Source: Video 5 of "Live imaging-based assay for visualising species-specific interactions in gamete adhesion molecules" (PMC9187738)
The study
The authors express gamete adhesion molecules in cultured cells and film the cells as they move and meet. IZUMO1 is a sperm membrane protein and JUNO its known binding partner on the egg. The host cells are BHK (baby hamster kidney) cells, chosen because they are motile and do not spontaneously adhere or fuse with each other.

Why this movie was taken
It belongs to the mixing experiments, in which cells transfected separately with IZUMO1 or JUNO are combined, incubated for 20 h, then filmed. Green: IZUMO1 fused to Venus; magenta: JUNO fused to mCherry. Both label the proteins themselves, not whole cells; untransfected cells would be unlabelled. The proteins are probably the mouse versions, expressed from a constitutive promoter, but the caption does not say. Single panel, spinning disk confocal, 40x objective, one frame every 6 min; the printed clock (h:min) runs from 00:00 to 12:00. The length of the scale bar is not stated for this movie.

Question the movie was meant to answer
How are the IZUMO1 and JUNO signals distributed in the cells over time, and does contact between the two kinds of cell affect this?

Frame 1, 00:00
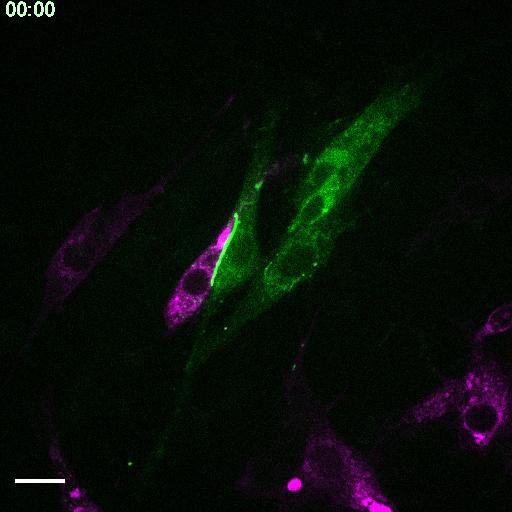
On sperm, IZUMO1 is a single-pass transmembrane protein, and on eggs JUNO is normally held by a GPI lipid anchor; they bind across the gap between the two membranes, docking the gametes. Here BHK fibroblasts, which do not normally stick to one another, each carry one partner. The experiment asks whether contact alone redistributes the proteins, and whether the cells then stay attached as they crawl.

After 20 h of co-culture, one pair is already engaged. An IZUMO1 cell lies flank to flank with a JUNO cell, and IZUMO1-Venus is concentrated in a sharp line along their shared border, far brighter than on that cell's free edges. Probably IZUMO1 diffusing in the membrane is trapped there by JUNO. The line is slightly whitened, hinting that JUNO is enriched too, but its strong signal just behind the border could be intracellular.

Elsewhere both proteins sit largely in reticular and perinuclear pools around dark nuclei, as expected for proteins in the secretory pathway, and JUNO cells without an IZUMO1 neighbour show no such line. Small IZUMO1 patches also mark both ends of a faint JUNO-positive process between two IZUMO1 cells, possibly smaller contacts. The paired cells' signals remain separate, so there is no sign of fusion.

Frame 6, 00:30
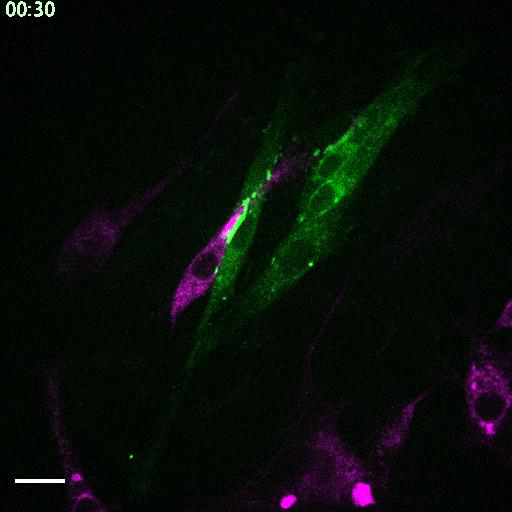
The paired cells stay attached while the JUNO cell crawls along and across its partner, and the IZUMO1-rich contact is remodelled with the movement. By about 00:12 to 00:18 the long line has broken near the JUNO cell's nucleus, leaving one isolated spot there, while the forward part has become shorter and thicker. A chain of IZUMO1 patches then extends ahead of it. Probably the trapped protein is gathered forward as the rear contact peels apart, though a tilting interface would also look broader.

The faint process noted earlier now looks like this JUNO cell's own leading extension, passing over or under the IZUMO1 cell: JUNO signal brightens in it by 00:24 to 00:30 as the cell body narrows. Where it reaches the next IZUMO1 cell, IZUMO1 sharpens along the facing edge at 00:30, probably a new contact forming within minutes.

The overlap is whiter at the thick contact, strengthening the case for JUNO enrichment there, but neither label has spread through the partner, so fusion remains unsupported.

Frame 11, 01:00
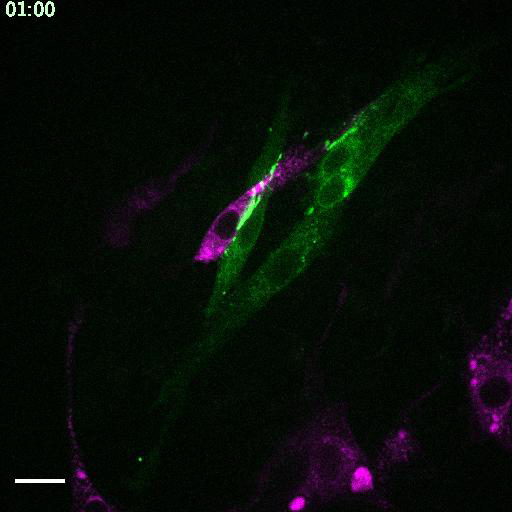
The JUNO cell hauls its body forward along the IZUMO1 cell, and the adhesion behaves like a fairly fixed patch that the cell slides past. Its rear stretches into a thin tail by 00:48 to 00:54, then snaps in by 01:00, leaving a blunt end, as when rear attachments release in a crawling fibroblast. Its nucleus ends up beside the thick IZUMO1 contact, which moves much less and stays near the IZUMO1 cell's own nucleus. This weakens my earlier idea that IZUMO1 is swept forward. An unpaired JUNO cell also retracts and shifts along its process, so the pull need not come from adhesion.

JUNO signal now fills the leading part more strongly, and whitish overlap marks the crossing. At the second IZUMO1 cell, the edge signal seen at 00:30 faded, then returned at 00:54 as a continuous line that persists, probably a contact stabilising where the JUNO front lands. The labels remain unmixed, so binding still proceeds without visible fusion.

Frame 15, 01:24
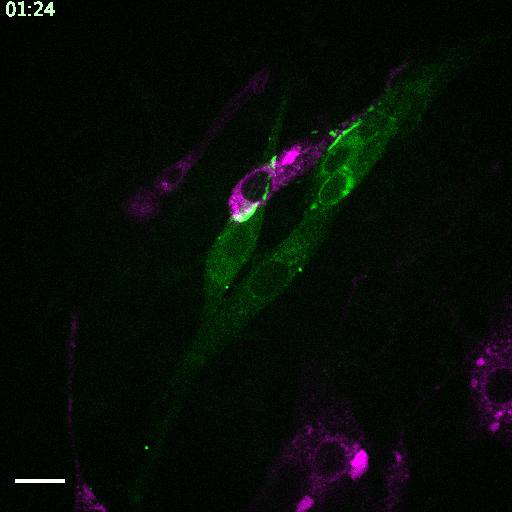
The JUNO cell keeps crawling forward, but its rear stays held to the IZUMO1 cell, so the adhesion becomes a compact cap at its trailing end. The thick IZUMO1 patch barely moves, while the JUNO nucleus advances past it into the crossing and the IZUMO1 nucleus shifts the other way, so the patch has now left both nuclei. Probably the linked proteins resist separation and collect where the retracting rear still pulls on its partner. At 01:24 the cap is strongly whitened, the clearest evidence yet that JUNO is enriched with IZUMO1, though the curved border could add optical overlap.

A bright JUNO pool travels through the crossing and sits ahead of the nucleus by 01:18, probably Golgi or another vesicle cluster; some overlap I took for JUNO enrichment there was therefore likely intracellular.

The JUNO front extends further along the second IZUMO1 cell, whose contact line persists. The unpaired JUNO cell also extends a process, without forming any such line. The labels remain unmixed.

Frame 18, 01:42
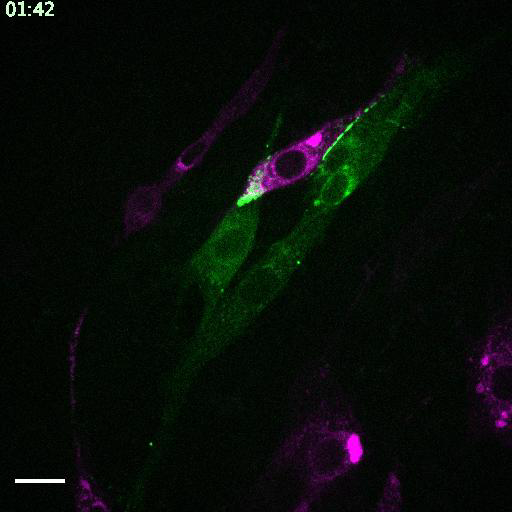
The JUNO cell moves most of its body past the first IZUMO1 cell and draws alongside the second, while the old adhesion still tethers its rear. By 01:30 the first cell's thin process crosses directly over or under the JUNO nucleus, confirming that the cells are stacked there; by 01:36 the nucleus has cleared it.

The compact cap then breaks up. From 01:36 its IZUMO1 signal spreads forward as whitened speckles across the JUNO rear, leaving a denser, IZUMO1-dominated tip at the junction. Probably traction is stretching the bound interface into folds and patches. Some speckles could instead be IZUMO1-bearing membrane torn off and taken up by the JUNO cell, but this view cannot separate surface from internal signal.

At the second cell, IZUMO1 consolidates into a longer, straighter line as the JUNO flank settles against it. The unpaired JUNO cell also advances, so contact is not needed for migration. Neither label spreads through a partner's whole cell, so fusion remains unsupported.

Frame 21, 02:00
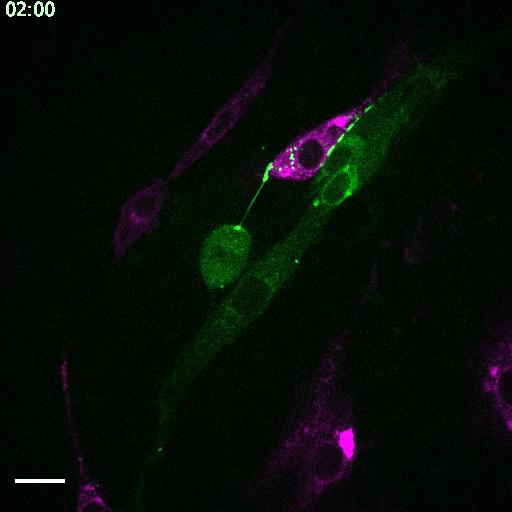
The first IZUMO1 cell now pulls away from the JUNO cell, yet the adhesion holds, drawing its membrane into a tether. At 01:48 the speckles on the JUNO rear are gone and IZUMO1 forms a thick plate at the junction, so most were probably folds of the bound interface. By 01:54 the IZUMO1 cell has withdrawn its processes and is rounding up. It leaves a straight IZUMO1-rich thread, like a retraction fibre, ending in a patch on the JUNO cell; by 02:00 the thread is thinner and dimmer. Rounding could reflect lost substrate attachment or approaching mitosis; nothing here decides.

Discrete IZUMO1 puncta, some whitened by JUNO overlap, now lie between the JUNO rear and nucleus, away from the patch. This strengthens the case for torn membrane being taken up (trans-endocytosis), though surface fragments remain possible.

The second contact persists but breaks into short segments, perhaps through uneven detachment or clustering. The JUNO cell shows no general IZUMO1 labelling, which argues against fusion.

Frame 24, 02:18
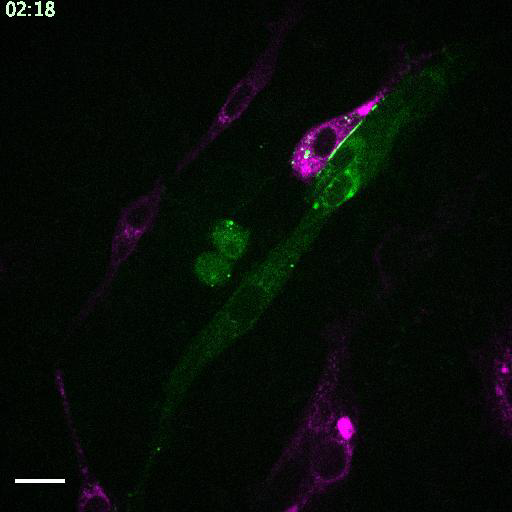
The first IZUMO1 cell divides, which settles the earlier question: its rounding was mitotic. It pinches at mid-body by 02:06 and forms two daughters by 02:12. A small dark nuclear area returns in the daughter nearer the JUNO cell by 02:18, probably as the nuclear envelope re-forms.

The tether gives way as cytokinesis proceeds. At 02:06 a bright stub remains on the JUNO cell and an IZUMO1 spot on the dividing cell, with little signal between; by 02:12 the stub has shrunk to a faint strand. The thread, rather than the bound patch, seems to have failed first, which fits strong IZUMO1–JUNO adhesion.

The JUNO cell keeps IZUMO1 puncta after losing that donor, so protein has been transferred. Some gather into fewer, larger spots beside the nucleus, while by 02:18 others lie ahead of it in the leading part. Such dispersal favours trans-endocytosis, as shown for VE-cadherin between endothelial cells (PMC3946293), though surface fragments could also drift and some spots may come from the second contact.

Meanwhile the second contact's segments rejoin into a nearly continuous IZUMO1 line along the JUNO flank, so its earlier fragmentation was reversible.

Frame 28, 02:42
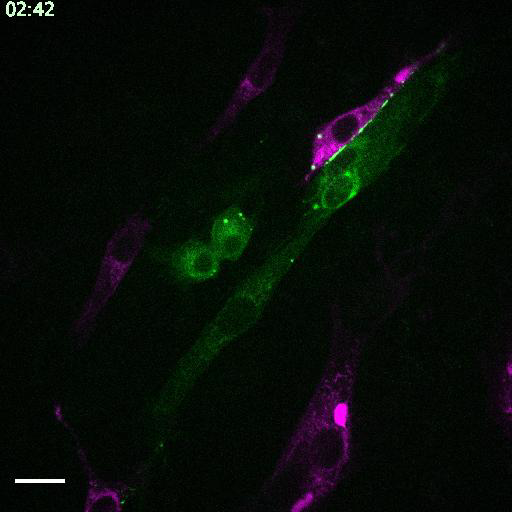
The JUNO cell stretches and slides forward along the second IZUMO1 cell, and their adhesion lengthens with it. The contact's rear end stays nearly fixed, while IZUMO1 spots and dashes appear progressively further ahead, so by 02:42 a thin, beaded line follows most of the JUNO flank. Probably new IZUMO1–JUNO bonds zip up along the advancing edge, with existing protein spread over a longer interface. By contrast, two JUNO cells whose tips met or nearly met part cleanly by 02:24, with no tether.

The transferred IZUMO1 puncta take different routes in the JUNO cell. From 02:24 to 02:36 small spots lie along its far side and in its leading part, away from the contact line. Two brighter, strongly whitened spots stay behind the nucleus; by 02:42 one is at the rear tip and the other partway along the far margin. Both proteins are probably held together in them. This fits vesicles carried in more than one direction, although material moving on the surface near the cell edge is not excluded.

The daughters leave mitosis: their nuclei enlarge, and the one further from the JUNO cell begins spreading by 02:36 as perinuclear IZUMO1 returns. Neither has re-engaged JUNO.

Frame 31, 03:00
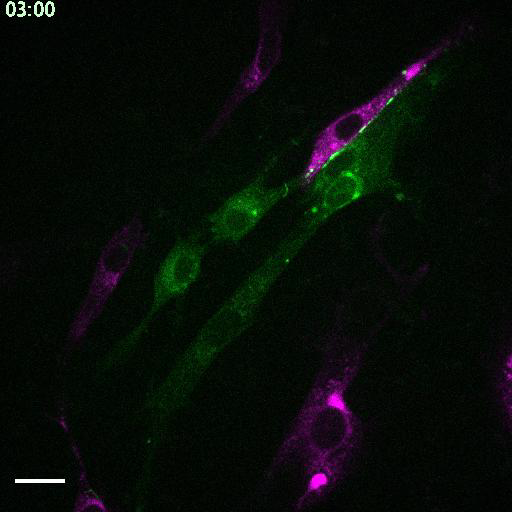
The two daughters finish leaving mitosis by respreading as fibroblasts and moving apart, one extending a long process away from the JUNO cell and the other sending processes toward it. By 03:00 a process from the nearer daughter, with a small hooked IZUMO1 fold, almost reaches the JUNO tail. The tail carries whitened speckles, but one spot was already there, so re-engagement is only possible.

At the second contact, the IZUMO1 line persists along the JUNO flank while the far side of the IZUMO1 group dims and draws in, leaving a spot-tipped process. Probably the bound side resists a retraction that the free side cannot. The large JUNO cell, unpaired until now, meanwhile sends a very faint arm toward that process; by 03:00 the arm ends a short way from the IZUMO1 spot, with no contact yet shown.

One whitened spot leaves the JUNO margin for the nuclear edge by 02:48; a similar spot sits beside the bright JUNO pool at 03:00, perhaps the same one. This forward movement favours vesicle transport, though surface movement remains possible. The labels otherwise remain unmixed.

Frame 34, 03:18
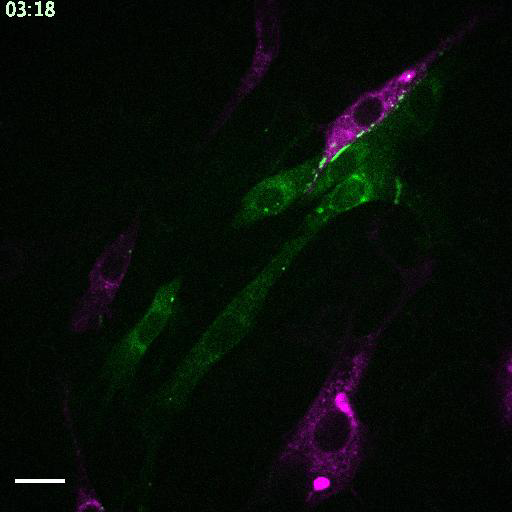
Both daughters meet JUNO cells again after mitosis. A process of the nearer one reaches the JUNO tail by 03:06, its body moves in behind, and by 03:12 to 03:18 IZUMO1 forms bright, partly whitened patches and beads along the facing tail edge. Probably surface IZUMO1 is again captured by JUNO within minutes, though some tail speckles were already there. The further daughter migrates past a different JUNO cell, and by 03:18 small IZUMO1 marks lie on that cell, with a short strand between them; probably a brief contact tore off or stretched some membrane.

A third encounter begins at the far side of the IZUMO1 group. A bright IZUMO1 spot there grows into a Y and then an arc by 03:18, just where the faint arm of the large JUNO cell points; at 03:12 its tip nearly touches. This is probably a new contact with a lamella almost too faint to see.

The migrating JUNO cell's nucleus advances while its tail thins. Several dark nuclear areas are now distinguishable behind its older contact, so the second IZUMO1 cell is probably several overlapping cells; fusion among them is possible, since IZUMO1 alone can fuse BHK cells (PMC9671554). Cell-wide mixing of the two labels remains absent.

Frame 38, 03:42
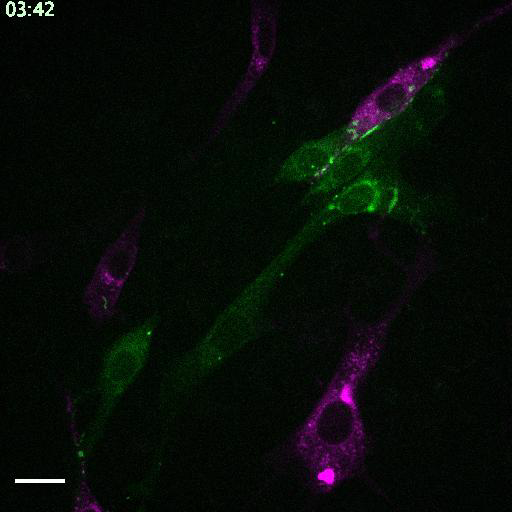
The JUNO cell keeps advancing and now turns over its older contact instead of sliding past a fixed arc. By 03:24 to 03:30 the rear arc joins the nearest dash ahead into one straight line; then its rear part fades, and by 03:42 a shorter line lies further forward. Probably rear bonds peel away or redistribute while bonds near the advancing body persist. The re-engaged daughter follows closely, keeping bright IZUMO1 spots and whitened beads along the thinning tail.

IZUMO1 patches near the JUNO border become curled clusters within the cell's rear outline by 03:30, and another clump comes to lie ahead of the nucleus. This suggests uptake of bound membrane, although surface folds remain possible.

The further daughter leaves the JUNO cell it passed, which retains a curled IZUMO1 fragment to 03:42. Its own front then reaches the process of a lower JUNO cell, where an IZUMO1 spot appears by 03:30 and persists, probably a new adhesion. At the far side of the IZUMO1 group, the bright arc persists and the faint arm of the large JUNO cell meets its end by 03:36, strengthening the case for contact there. Neither label spreads throughout a partner.

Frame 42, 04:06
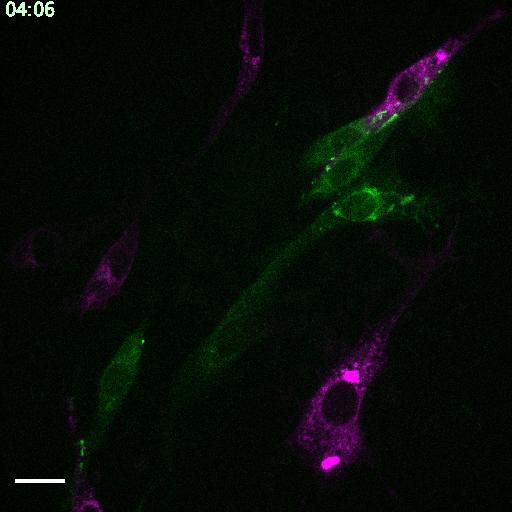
The JUNO cell keeps migrating, and the re-engaged daughter crawls up close behind it, so the pair travel together while their shared interface is rebuilt. The tail between the IZUMO1 cells still carries whitened beads, and the flank contact has moved forward alongside the JUNO body, probably by continued loss of bonds behind and retention ahead. The curled IZUMO1 clusters in the JUNO rear straighten by 04:00 into streaks nearly parallel to that contact, where the daughter's front now meets or overlaps it. This weakens my uptake reading for them: they are more likely folds of a surface contact being stretched.

The further daughter's contact grows from a spot at 03:42 into a beaded line along the lower JUNO process, strengthening the case for adhesion there. The IZUMO1 fragment on the JUNO cell it passed earlier disappears by 03:54, through uptake and quenching, loss, or a change of focus.

The bright IZUMO1 arc crumples into clumps while the faint arm of the large JUNO cell still touches the IZUMO1 cell beside it. Probably a contact is being remodelled by that arm, although a membrane fold could look similar. Labels remain unmixed.

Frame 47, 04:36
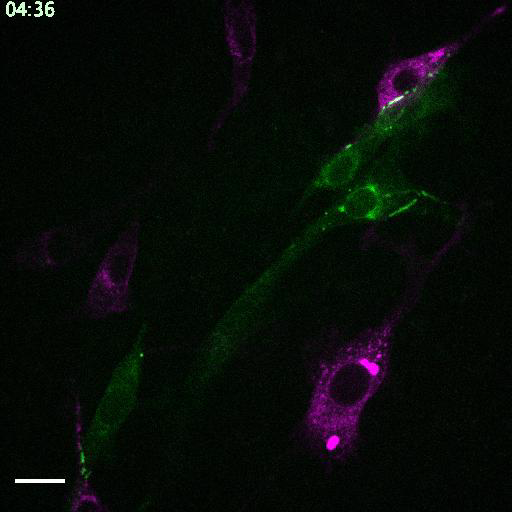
The JUNO cell draws in its rear while one of the two IZUMO1 cells flanking its tail moves up beneath or beside it, and their adhesion condenses into a short, continuous interface. That IZUMO1 cell's trailing part withdraws fastest around 04:24 to 04:30, and its body ends up at the JUNO rear. The IZUMO1 streaks merge meanwhile into a sharp, whitened line along the blunting JUNO edge, with beads further ahead. This supports my fold reading over uptake: slack bound membrane probably flattened as the cells realigned. A whitened spot remains on a faint JUNO strand further back, probably a residual attachment.

The further daughter's contact also persists, shifting toward the lower JUNO cell body as the daughter slides the same way.

Elsewhere, the crumpled IZUMO1 clumps spread into straight lines along the bright IZUMO1 cell. One faint arm of the large JUNO cell reaches that cell near the inner end of the lines and a second reaches toward their outer end by 04:24, so they are probably contact edges drawn out between two JUNO arms. JUNO enrichment there is not shown, and part may be folded membrane. Both bright JUNO pools move along with the large cell, as expected for internal compartments or aggregates. The labels remain unmixed cell-wide.

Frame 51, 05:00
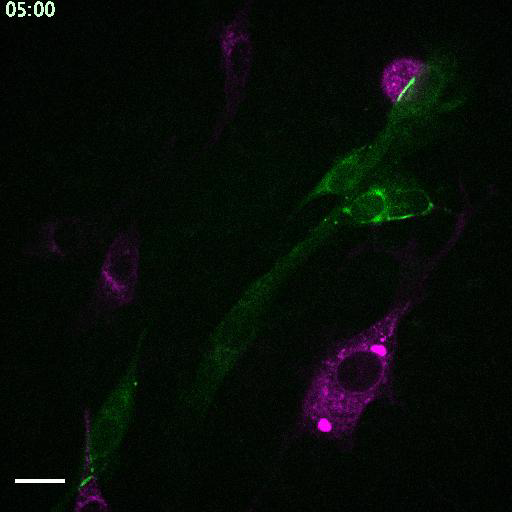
The JUNO cell abruptly rounds up, probably entering mitosis, yet keeps its adhesion to the IZUMO1 cell. It is still elongated with a dark nucleus at 04:48; by 04:54 it has lost its leading process and thin tail and become a speckled sphere with no nuclear gap. That fits nuclear-envelope breakdown and dispersal of the bright JUNO pool as mitotic Golgi fragments, though detachment or cell death is not excluded until it divides.

The flank beads disappear as the IZUMO1 contact becomes one straight, sharp line, probably because cortical tension flattens the bound membranes. Unlike the earlier IZUMO1 division, no long tether forms. Faint overlap beyond the line suggests that the two cells are partly stacked. The whitened spot on the tail is lost during rounding.

The further daughter's contact compacts to a short bar nearer the lower JUNO body. Elsewhere, the separate IZUMO1 lines join into a closed loop that follows the bright IZUMO1 cell's margin, thickest on the side facing the large JUNO cell. At 04:48 to 04:54 a thin JUNO strand meets the loop's tip and a short JUNO arm lies beneath its inner end, so contact probably shapes this enriched edge.

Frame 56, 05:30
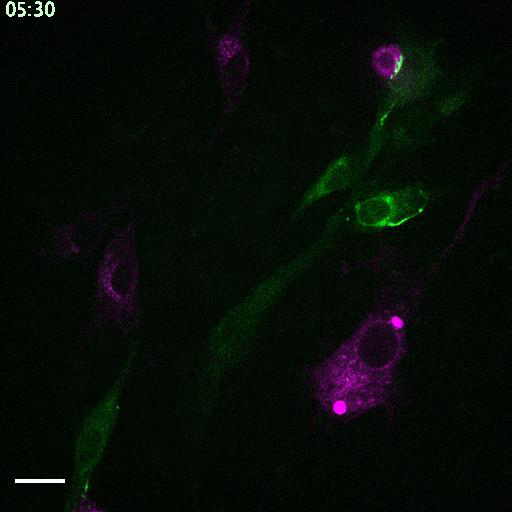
The rounded JUNO cell probably divides while still held by its IZUMO1 partner. By 05:06, about 12 minutes after rounding, the sharp sphere loses roughly a quarter of its in-focus area and a second, blurred JUNO body appears on the other side of the IZUMO1 line. A dark, probably nuclear centre returns in the sharp body by about 05:18. Together these fit two daughters at different heights leaving mitosis, and the timing resembles the earlier IZUMO1 division. No furrow is seen, so shrinkage through detachment or death, with material shed beside the cell, is less likely but not excluded.

The IZUMO1 line first shortens, then curves around the smaller JUNO body and by 05:30 becomes a broken, whitened crescent. Probably the bound membranes conform to the reduced surface and buckle. A separate IZUMO1 streak forms along the trailing process without clear JUNO overlap, so it may be a fold or a remnant of the old tail contact.

The further daughter's contact stretches into beads, then shortens as the lower JUNO process withdraws and the daughter follows. The large JUNO cell's arms draw back slightly from the bright IZUMO1 cell by 05:24, yet the enriched IZUMO1 edge persists. The labels show no cell-wide mixing.

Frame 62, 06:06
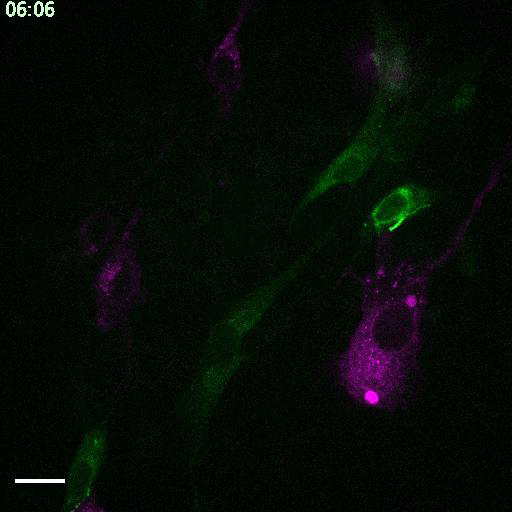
The large JUNO cell renews its contact with the bright IZUMO1 cell. Its faint front advances as a narrow process that reaches that cell's IZUMO1-lined edge by about 05:36 to 05:42 and stays there. The line breaks into segments, then shortens to a thick bar beside the process tip as the IZUMO1 cell compacts. IZUMO1 therefore gathers where JUNO membrane is pressing, as expected for an adhesion that is being drawn together. Little whitening is visible, so JUNO enrichment is unproven.

JUNO-only puncta accumulate between the nucleus and that front from 05:48, probably vesicles delivering or recycling membrane; without IZUMO1 in them, they give no sign of partner uptake.

The rounded JUNO cell and its IZUMO1 crescent blur from 05:42, probably rising out of focus. As the sharp body dims, two similar blurred JUNO bodies remain side by side at 05:54 to 06:06, with the crescent beside the first. This strengthens the case for two daughters, and both stay with the IZUMO1 cell.

The further daughter's contact dwindles to small spots as it withdraws its far process. Cell-wide label mixing remains absent.

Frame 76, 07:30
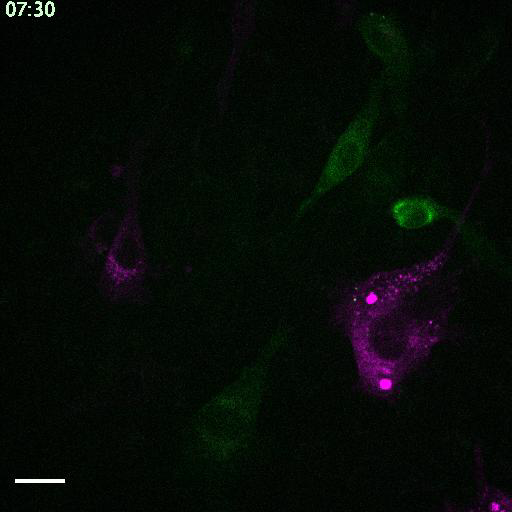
The contact between the large JUNO cell and its bright IZUMO1 neighbour fails, and its breakage is the best evidence that it was an adhesion. By 06:18 the IZUMO1 bar has been drawn into two strands along the JUNO process. By 06:36 that process has retracted, leaving a whitened spot within the JUNO outline and a small IZUMO1 remnant on its donor, briefly thread-like before shrinking back. Probably the membrane tore beside the bound patch, as in the earlier tether. The transferred spot then splits or is joined by others and shifts position from frame to frame, with one or a few whitened spots left to 07:30, either endocytosed or on the surface.

Freed of JUNO, the IZUMO1 cell compacts and loses its bright edge, so the enrichment depended on contact. Its faint process later crosses the JUNO cell's thin extension without clear IZUMO1 accumulation; perhaps they lie at different heights.

The JUNO cell spreads, and its puncta line up toward that extension. The blurred JUNO bodies from the earlier rounding move with their IZUMO1 partner and leave the field by about 06:54, and the further daughter and its JUNO partner leave as well. No fusion is visible.

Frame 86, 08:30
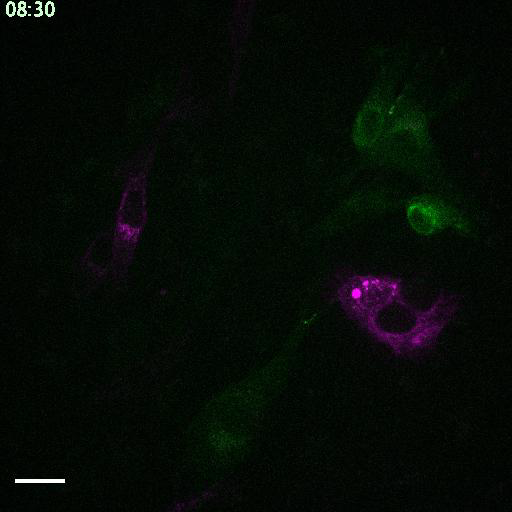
The large JUNO cell withdraws its thin extension from the IZUMO1 process it was crossing, without leaving IZUMO1 behind or drawing a tether. The extension fades from 07:42 and is gone by 08:12, so that crossing was probably not adhesive.

The JUNO cell's whitened remnants draw up beside a bright JUNO pool by 07:42, fade by 08:00 and disappear by 08:12. This favours endocytosis and delivery to lysosomes, where acid would quench Venus but spare mCherry; loss from the surface or from focus could look similar. JUNO puncta meanwhile gather around a dim round area beside that pool, probably a nucleus. The larger dark area I took for the nucleus opens between two arms of the cell, so it may be a gap or an unlabelled cell.

Another IZUMO1 cell extends toward the JUNO cell, and IZUMO1 brightens at its tip by 08:30, possibly a new contact with a faint JUNO lamella. However, two converging IZUMO1 cells also form a bright streak without visible JUNO, so folding remains possible.

